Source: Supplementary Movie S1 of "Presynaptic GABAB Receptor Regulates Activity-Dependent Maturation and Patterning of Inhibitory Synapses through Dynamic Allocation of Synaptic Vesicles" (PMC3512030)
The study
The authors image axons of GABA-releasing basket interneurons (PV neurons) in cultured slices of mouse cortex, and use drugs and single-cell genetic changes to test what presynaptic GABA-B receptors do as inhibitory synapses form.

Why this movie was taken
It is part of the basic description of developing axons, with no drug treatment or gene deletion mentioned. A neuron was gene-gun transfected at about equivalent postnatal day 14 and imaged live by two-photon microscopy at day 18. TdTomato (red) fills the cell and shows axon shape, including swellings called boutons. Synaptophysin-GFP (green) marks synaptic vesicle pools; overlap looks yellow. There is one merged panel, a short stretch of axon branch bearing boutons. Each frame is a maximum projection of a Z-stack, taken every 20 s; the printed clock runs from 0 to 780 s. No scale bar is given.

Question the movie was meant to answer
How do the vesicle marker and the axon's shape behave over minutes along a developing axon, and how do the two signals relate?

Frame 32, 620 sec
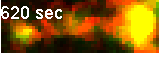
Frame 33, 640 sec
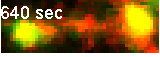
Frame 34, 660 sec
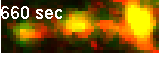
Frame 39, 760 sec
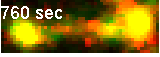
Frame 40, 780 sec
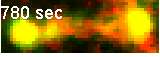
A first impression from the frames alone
A bouton stays swollen while nearly empty of vesicles, then refills within 20 s. Seen: after emptying at 660-680 s, the small bouton is visible at 700-740 s as a TdTomato-dominated swelling with little synaptophysin. At 760 s it abruptly holds a broad saturated pool. TdTomato is also weaker than at its peak, so partial shrinkage or a depth change is possible. Inference: the bouton site and its cytoplasmic swelling can outlast the vesicle pool for about a minute and remain able to recapture one, so the site's identity does not depend on the vesicles it holds.

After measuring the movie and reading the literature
A small bouton fades and refills, both colours
In one film, a small swelling on a developing inhibitory axon fades for about a minute and brightens again between two frames 20 s apart, but its cell-fill signal mostly fades and returns with its vesicle signal, so the film does not show a swollen bouton standing empty.

Two things need saying first. The deciding test, a true green-to-red ratio in raw unsaturated stacks, cannot be run on this clipped film. And the whole claim rests on one bouton, one film and three frames.

The question was whether a basket-cell bouton stayed swollen for about a minute while nearly empty of vesicles, then refilled in 20 s.

The refill is real in the pixels. Synaptophysin-GFP is low from 660 to 740 s and rises about 2.5-fold by 760 s. The same bouton made similar upward steps at 580 and 640 s, so this is one longer dip in a flickering series.

The empty swelling is not established. TdTomato also falls: at 680 s it is the lowest of 40 frames, and at 700-740 s it is 65% of its bright-phase mean with roughly half the bright area. The site is not empty of green either, which stays at 41% and still peaks there. In 10 of 11 large green steps red moves the same way, and in smaller regions 12 of 15 and 13 of 15. Fitted without frames 34-38, the relation predicts the red of the disputed frames to within 1.3 SD on average in every region tried.

Some measurements go the other way. In small regions frame 36 alone is too red by up to 3.2 SD, although the excess is gone by frame 38. Frame 1 is too red in every fit. The fits extrapolate. Clipping makes a dimming bouton look redder in simulation, but the measured fall in ratio is somewhat larger than that simulation gives. So partial uncoupling is unproven, not excluded.

Why both signals fade is untested. Shared loss of vesicles and volume, as the authors draw it, fits; so does movement in depth, as total visible green rises at the refill without a visible donor. No active-zone or site marker was imaged.

The paper covers the event. Its legend says the left punctum briefly disappeared and reappeared; Fig. 1G shows this segment in both colours fading and returning; the text stresses coupling and return to the same sites. Fig. 2 times such cycles. The other movies carry no volume marker; vesicle-only recurrence was commoner in S2 than in S4 by a rough detector that over-counts. Related work reports GABAergic boutons returning at fixed places and vesicle packets pausing at shared sites.

What is left is a one-event hint that red recovers before green. I score it low.

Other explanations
1. Depth movement or exit from the Z-range as the cause of the shared fading (about 30%; it overlaps the explanation above). FOR: both markers drop together; on refill left, middle and near-right regions all rise and the summed clipped green goes from 37226 to 51496, so visible neighbours do not supply the pool. AGAINST: frames are Z-projections, and the right bouton stays bright, although clipped.
2. Real emptying with a persisting swelling, as the reader proposed (about 12%). FOR: red stays above shaft in frames 36-38 (164 vs about 90); frame 36 red excess in small ROIs. AGAINST: green stays above shaft too (106 vs about 45), red shrinks, red was lowest at 680 s, and the excess is gone by frame 38.
3. Bleed-through between channels, making the markers covary: cannot be tested here.
4. Noise: background pixel SD about 20 in red vs 6 in green can give single-frame swings such as frame 36.

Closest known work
Nearest: PMC3512030 (source, opened in passages). Same bouton, same disappearance and reappearance, recurrence at fixed sites; it reports red and green moving together, so nothing established here is left as new. PMC3693093 (opened in passages): GABAergic boutons appear, disappear and reappear at specific axonal locations, and 13% of persistent boutons showed only the volume label after staining, the nearest published swelling without vesicle marker; differs in hours-long imaging without a live vesicle marker. PMC4049477 (opened in passages): synaptophysin-GFP at stable sites fluctuates within minutes, sites can disband or form at once; contact assay, no cell-fill comparison in what I read. PMC3103415 (opened in passages): vesicle transport packets pause repeatedly at shared sites, mean 107 s; no swelling measured.

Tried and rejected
Raw G/R ratio per frame (0.54-0.68 in frames 36-38): not used as proof of uncoupling, as clipping and the red shaft floor lower it, though clipping in that simulation does not explain all of the fall. Red at matched green over pixels: frames 36-38 redder than ON (211 vs 166 in the 100-130 bin), but this compares a dim bouton's centre with a bright one's flank, and frames 34-35 go the other way (117). Bouton width by half-maximum: red 5.3, 6.3 and 10.7 native pixels in frames 36-38, too unstable against the shaft to use. Refill source: no visible donor; only the clipped right bouton dipped (27858 to 25402). Site counts in S2 kept only as a rough contrast.

